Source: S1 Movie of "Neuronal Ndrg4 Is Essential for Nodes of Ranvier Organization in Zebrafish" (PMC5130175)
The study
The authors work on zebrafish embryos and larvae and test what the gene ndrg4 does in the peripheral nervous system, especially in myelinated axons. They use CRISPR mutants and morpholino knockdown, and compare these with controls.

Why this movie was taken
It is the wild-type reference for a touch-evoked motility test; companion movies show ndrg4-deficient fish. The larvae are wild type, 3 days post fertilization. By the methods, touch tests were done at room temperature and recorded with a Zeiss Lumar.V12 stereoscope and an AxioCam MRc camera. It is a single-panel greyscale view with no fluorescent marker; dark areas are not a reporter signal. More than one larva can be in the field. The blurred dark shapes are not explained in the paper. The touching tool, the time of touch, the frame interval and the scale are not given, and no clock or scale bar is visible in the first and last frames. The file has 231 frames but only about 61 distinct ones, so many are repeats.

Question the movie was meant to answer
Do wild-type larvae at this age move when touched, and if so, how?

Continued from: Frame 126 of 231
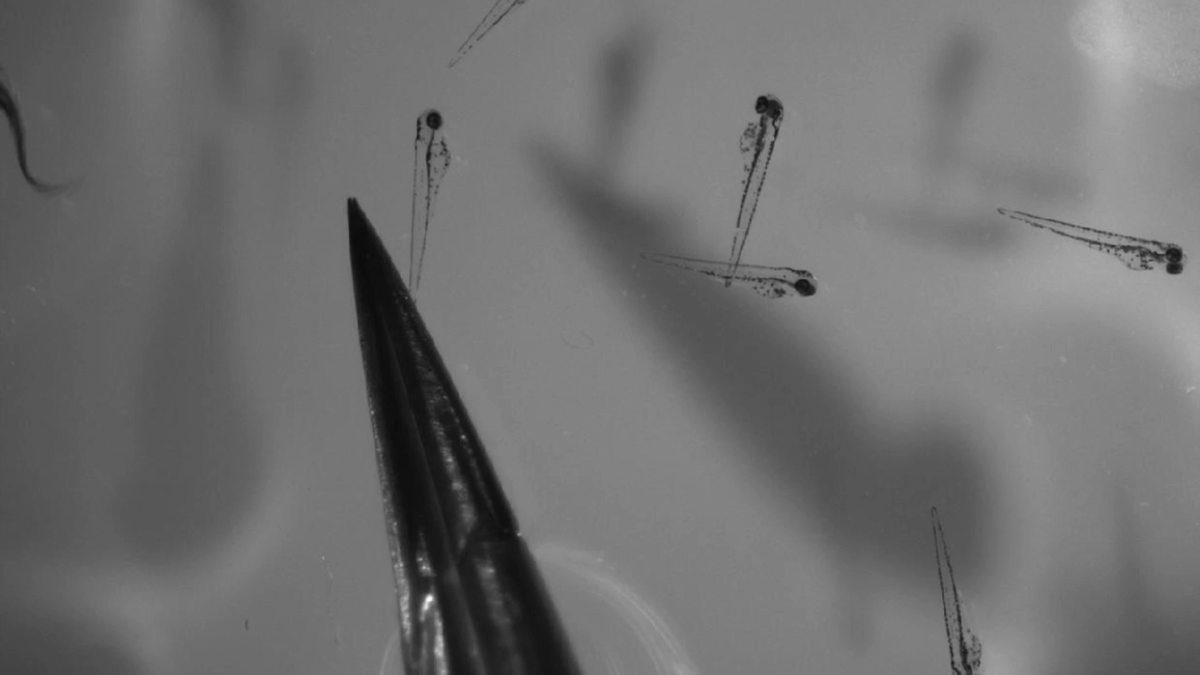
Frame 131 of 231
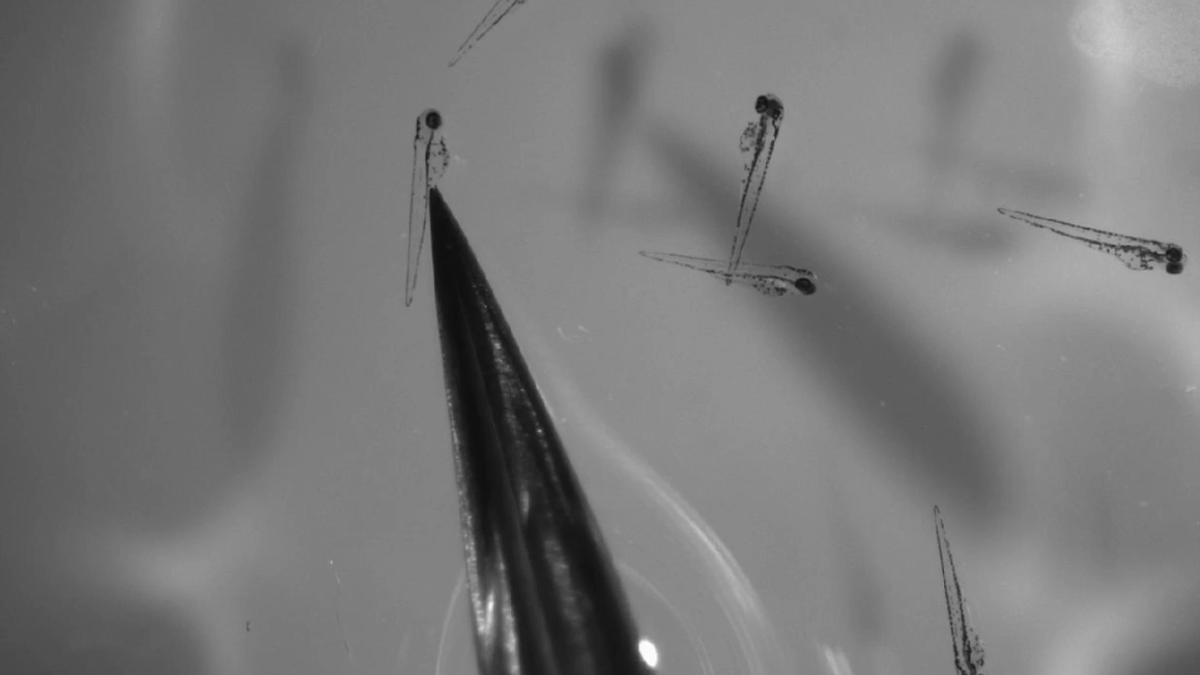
The first target's escape has carried it completely out of the field, while the neighbouring side-lying larva, which now appears to be the next target, stays at rest. The forceps have moved across so that their tip overlaps this second fish just behind the yolk. Its head and yolk hold their place and its axis stays straight. Its tail sits very slightly farther from the forceps, but with no bend, so passive displacement or distortion by the curved water surface explains this better than muscle contraction.

Contact is doubtful: the forceps' shadow now seems to lie a little farther from its tip than the larvae's shadows lie from their bodies, so the tip may have lifted slightly above the fish. The trunk Rohon-Beard endings may therefore still be unpressed.

The forceps swept sideways through the water close to this larva, and neither it nor the other five visibly swam. That strengthens local touch as the trigger for the earlier escape, although that fish may have felt stronger flow.

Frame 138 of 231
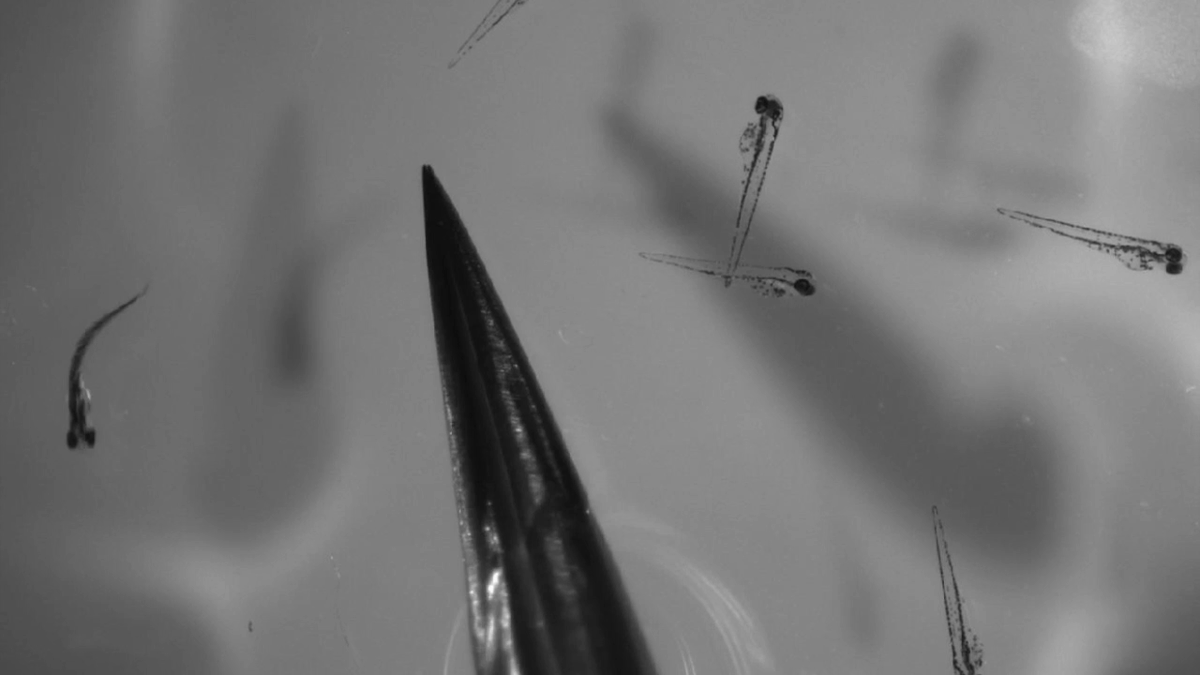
The second target has now fired its escape response. It rests beside the forceps, and by the next distinct image a larva lies more than two body lengths away, facing roughly the opposite way. This is almost certainly the same fish, although the first target returning cannot be excluded because the path was not recorded.

Its tail curves strongly to one side, so trunk muscle is probably still contracting there as part of a swimming stroke. The near reversal implies strong turning, but the first bend and any Mauthner involvement are again unseen. Both eyes now show, so the larva has rolled from its side to upright, which suggests that posture and balance control work during swimming.

The forceps' shadow again lies as far from its tip as the larvae's shadows lie from their bodies, so the tip has probably come down to their depth. Five neighbours stay still, even those darkened by that shadow. This second local response again favours touch, probably through trunk Rohon-Beard neurons, though contact is unseen.

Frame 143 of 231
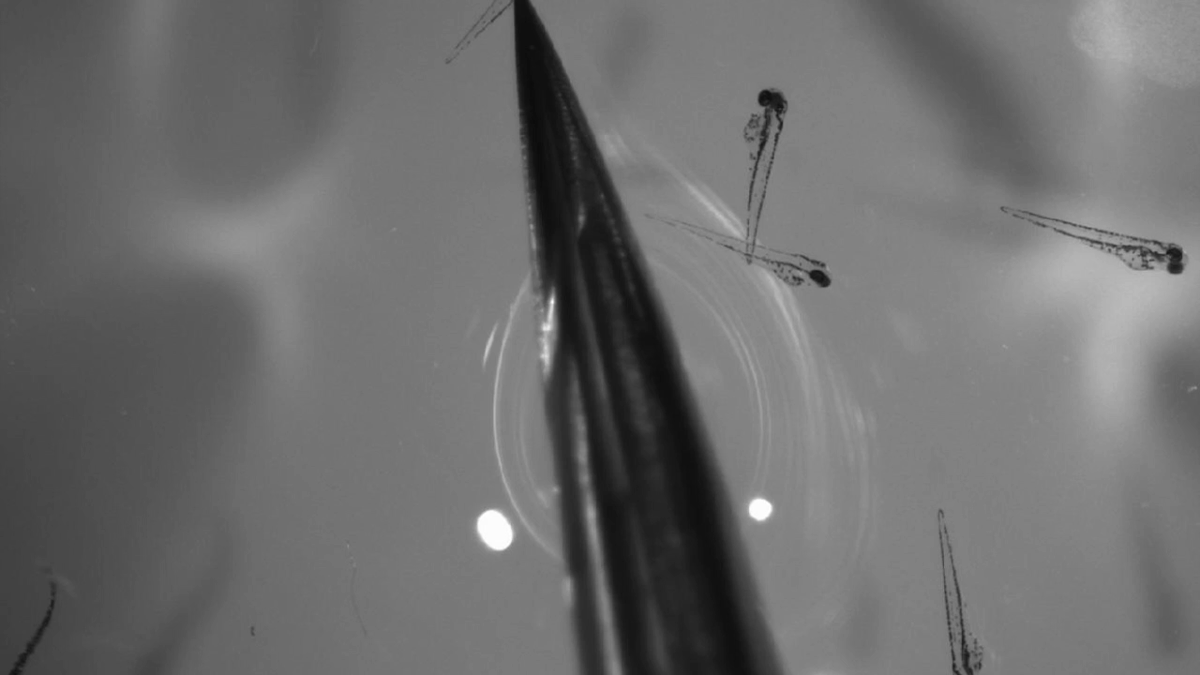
The second target's escape has carried on beyond the initial turn: the larva has kept roughly its new heading and its tail tip has travelled about one and a half more body lengths, leaving only its gently curved tail in view. Its shadow has moved with it. This is what repeated left-right contractions driven by spinal swimming circuits would produce, rather than one bend followed by a glide, although the individual strokes fall between recorded images.

The forceps now overlap or lie next to the trunk of the larva whose tail shows at the field's edge, probably the next target. Its tail stays straight and in place, so no escape is visible yet. The tip is at the edge of view and its shadow tip is not visible, so depth and contact cannot be judged.

The two crossed larvae tilt slightly while their bodies stay straight, and their apparent lengths change in opposite directions. Distortion by the curved water surface, perhaps with passive drift, explains this better than swimming. The other two neighbours remain at rest.

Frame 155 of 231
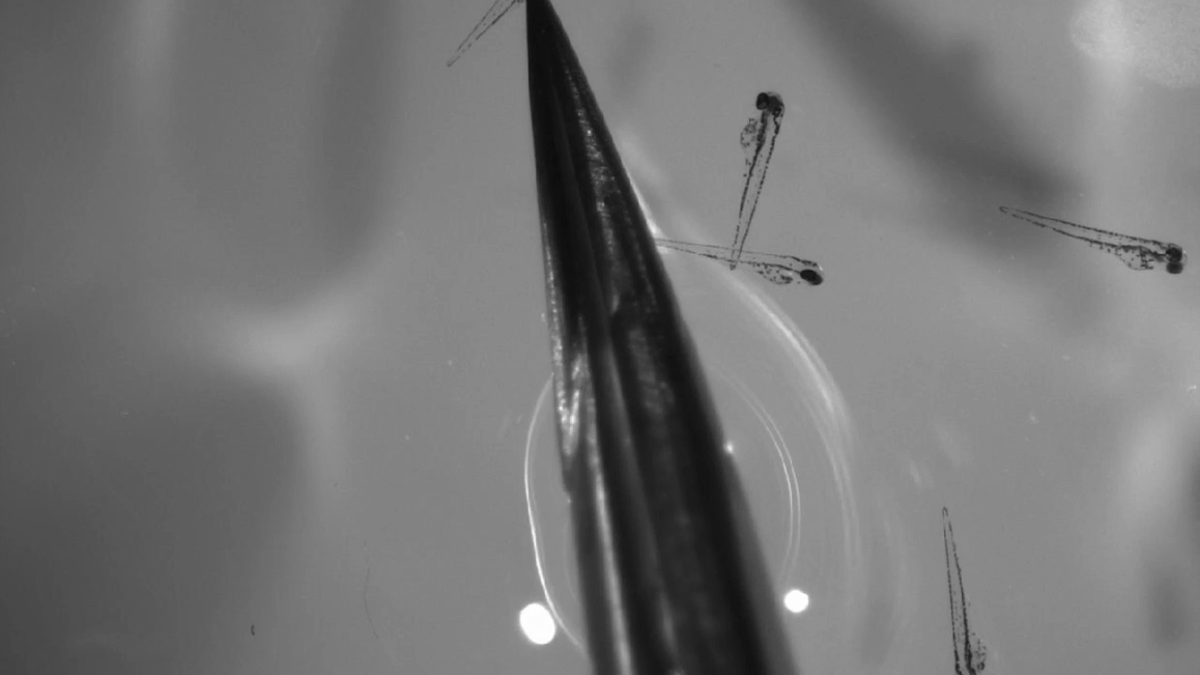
The second target's escape has now carried it completely out of the field: its tail and its shadow are both gone by the next distinct image, and it does not return. Swimming or gliding therefore outlasts the initial turn, although this last short exit cannot show whether motor neurons were still driving strokes.

The third larva has not visibly fired. Its exposed tail stays straight and in place while the forceps stay beside or over its hidden trunk, shifting only slightly. Its touch neurons are probably still unpressed or too weakly stimulated, though a small movement of the hidden head or trunk could be missed.

The two crossed larvae tilt again, their tails appearing to shift while their heads barely move. This happens in step with the forceps and the rings of curved water around them, which strengthens optical distortion over muscle contraction. The other two remain at rest, so moving the forceps through the water is still not enough to set off a general escape.

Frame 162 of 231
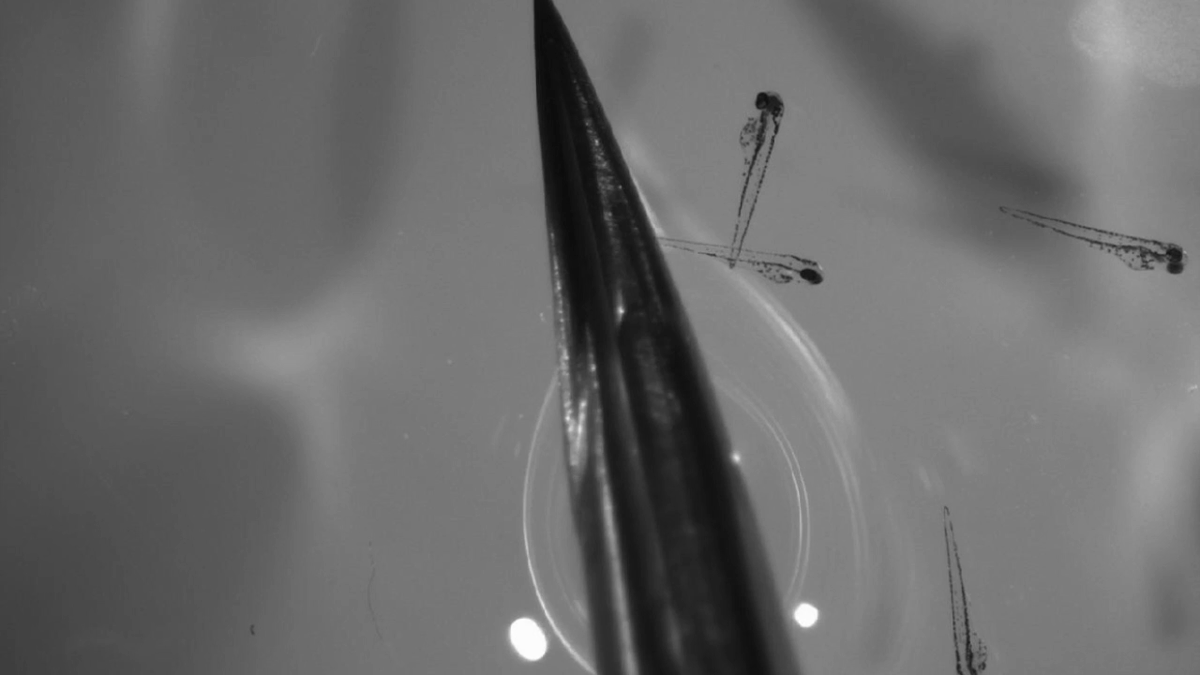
The third target has now most likely fired its escape response. Its straight tail lies beside the forceps at the start, then is gone by the next distinct image and does not return. The forceps shift only slightly, away from where the tail had been, so they are not simply hiding it. A passive push is possible, but would have to carry the whole tail out of view with little tool movement. Active swimming driven by trunk muscle fits better.

With its head and trunk never in view, this fish adds nothing about the first bend, turn direction or Mauthner involvement. Contact is also unseen, though touch through trunk or head sensory neurons remains the likely trigger.

The four remaining larvae stay in place, including the crossed pair near the forceps shaft. That makes three departures in this trial, each by the larva nearest the tip, which again favours a local stimulus over a general disturbance or chance spontaneous swimming.

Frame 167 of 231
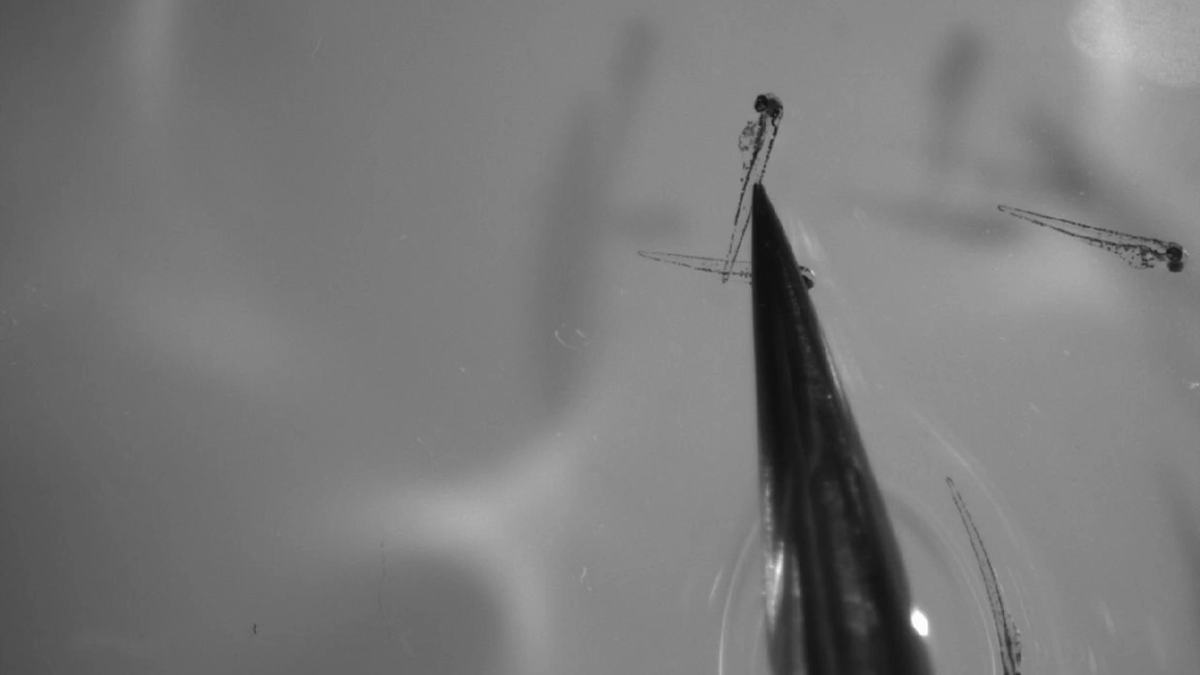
The larva that now lies under the forceps tip has not fired its escape response. The forceps have left the spot vacated by the third target and swept to the crossed pair, so that the tip overlaps one larva's trunk behind the yolk while the shaft hides the other's yolk and anterior trunk. Both heads stay almost where they were and the exposed tails are straight, so neither fish has turned or swum, although a twitch of the hidden trunk could be missed. The tip's shadow seems to lie somewhat farther from it than the larvae's shadows lie from their bodies, so the trunk Rohon-Beard endings are probably still unpressed.

The larva at the field's edge beside the shaft now looks smoothly curved and slightly displaced. A one-sided muscle contraction is possible, but it lies where the curved water surface around the forceps has moved in, so distortion is likelier. The remaining larva rests undisturbed, again suggesting that the sweep alone is not enough to evoke escape.

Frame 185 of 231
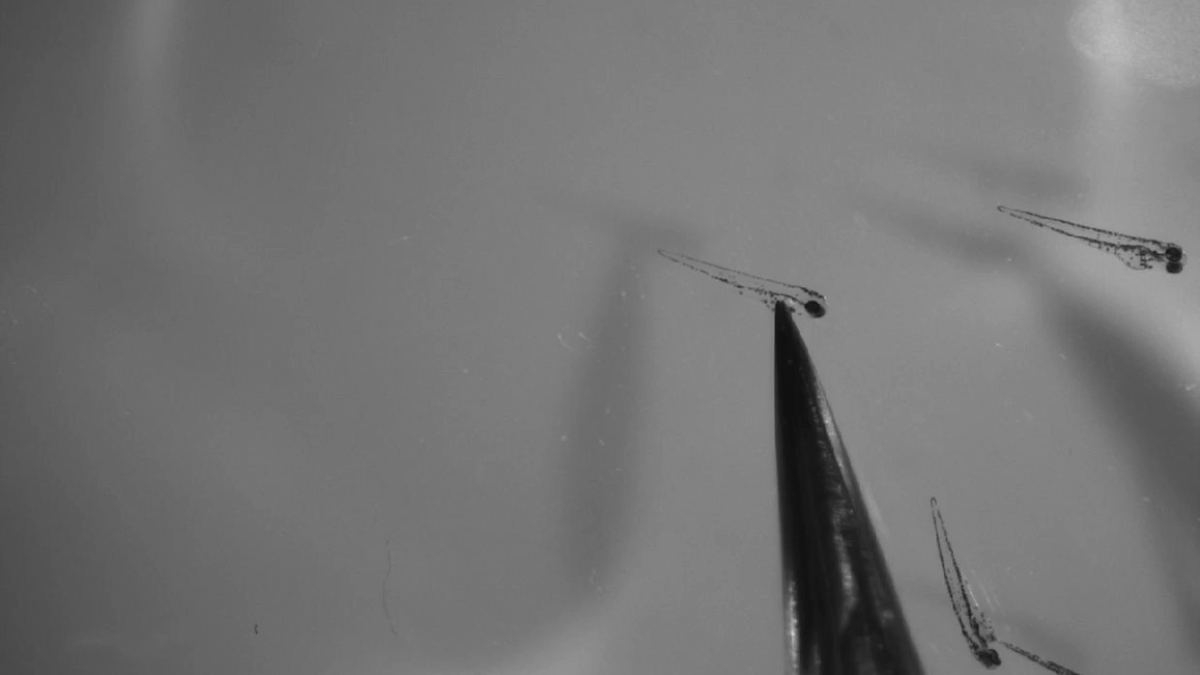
The fourth target has most likely escaped. It first stays still while the forceps advance from its trunk to its yolk, and the tip's shadow meets the fish's own shadow, so the tip has come near its depth. By the next distinct image the larva and its shadow are gone. Touch through Rohon-Beard endings over the yolk and anterior trunk is the likely trigger, but the forceps have also moved by then, so neither speed nor first bend can be judged.

The tip already lies at the yolk of the formerly crossed partner. This fish is straight and slightly rotated, which suggests a passive push or lost optical distortion rather than swimming. The tip's shadow offset again roughly matches the larva's, so contact is possible, yet no escape shows.

With the rings of curved water gone, the larva by the shaft looks shorter and straighter, supporting distortion as the cause of its earlier curve. A tail newly visible beside its head may belong to an escaped fish, but its identity is unknown. The remaining larva rests.

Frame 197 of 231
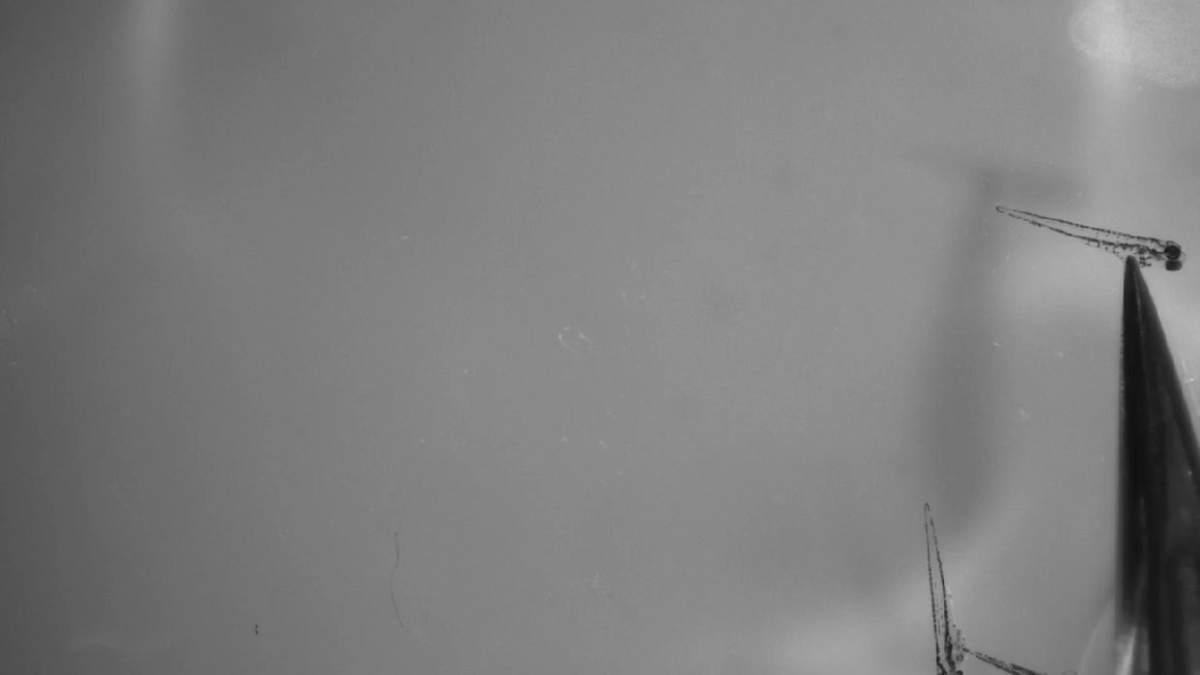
The fifth target, the larva with the forceps tip at its yolk, has now fired its escape response. It rests straight, and by the next distinct image it lies about one body length away, heading across its former axis. Its trunk bends slightly one way behind the head and its tail bends more strongly the other way, so muscle is probably contracting on opposite sides at different levels, as in a swimming wave passing tailward. The tail tip is smeared, so it was still moving as the image was taken. Because the fish has already travelled, this is probably a later swimming stroke, with the first bend missed again. Its two shadows, one on each side, are curved too, so the bend is real and not optical distortion. Both eyes now show, so this fish, like the second target, has rolled from its side toward upright. It then leaves the field.

Contact through yolk or trunk Rohon-Beard endings remains the likely trigger, though it is not resolved. The forceps now reach the yolk of the upright larva, which has not responded. The other larva and the adjoining tail shift slightly together without bending, suggesting passive drift or residual distortion.

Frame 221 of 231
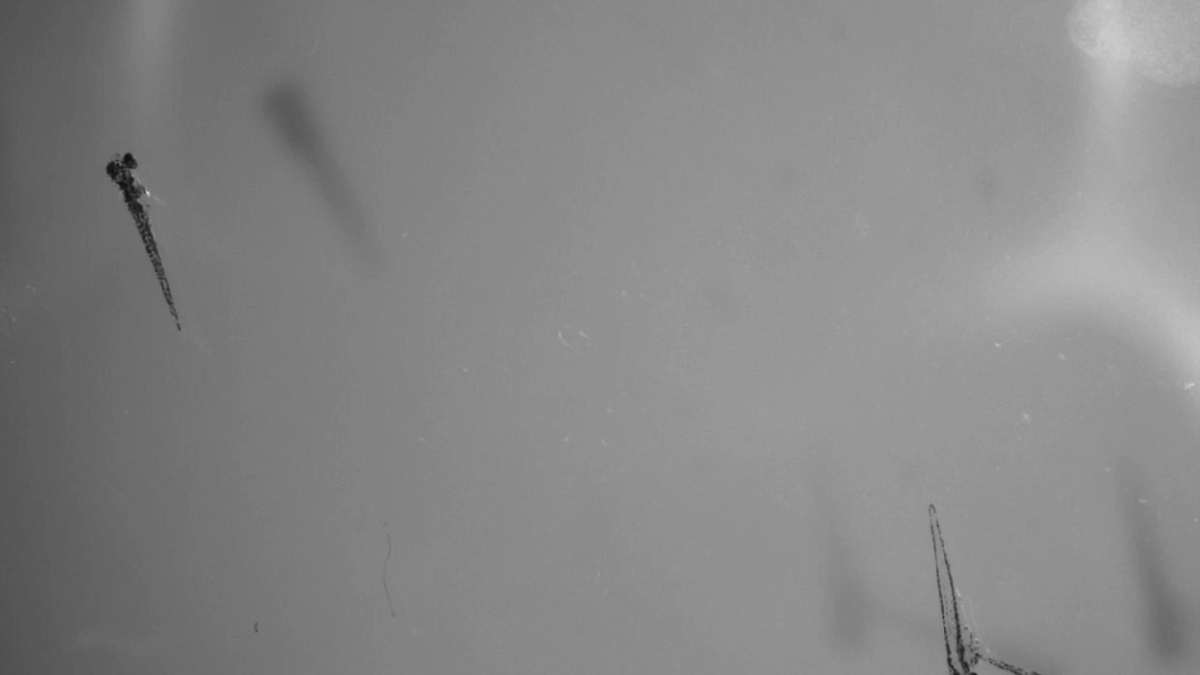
The sixth target, the upright larva, has now fired its escape response. It stays straight as the forceps advance over its yolk and anterior trunk, and by the next distinct image it and its shadow are gone. Its head already lay near the field's edge, so a short dart would suffice, and its first bend and turn direction are missed. Rohon-Beard endings over the yolk or trunk are the likely trigger, with contact still unseen.

After the forceps withdraw, an upright larva appears on the far side of the field, probably one of the escaped fish, but which one is unknown. Its trunk and tail are strongly bent, as is its shadow, so muscle is probably contracting in a swimming stroke. It then straightens and moves ahead only a fraction of a body length, which may mark the end of a swimming bout or the midpoint between strokes.

The last larva and the tail beside it shift slightly without bending. The departures continue to track the fish nearest the tip.

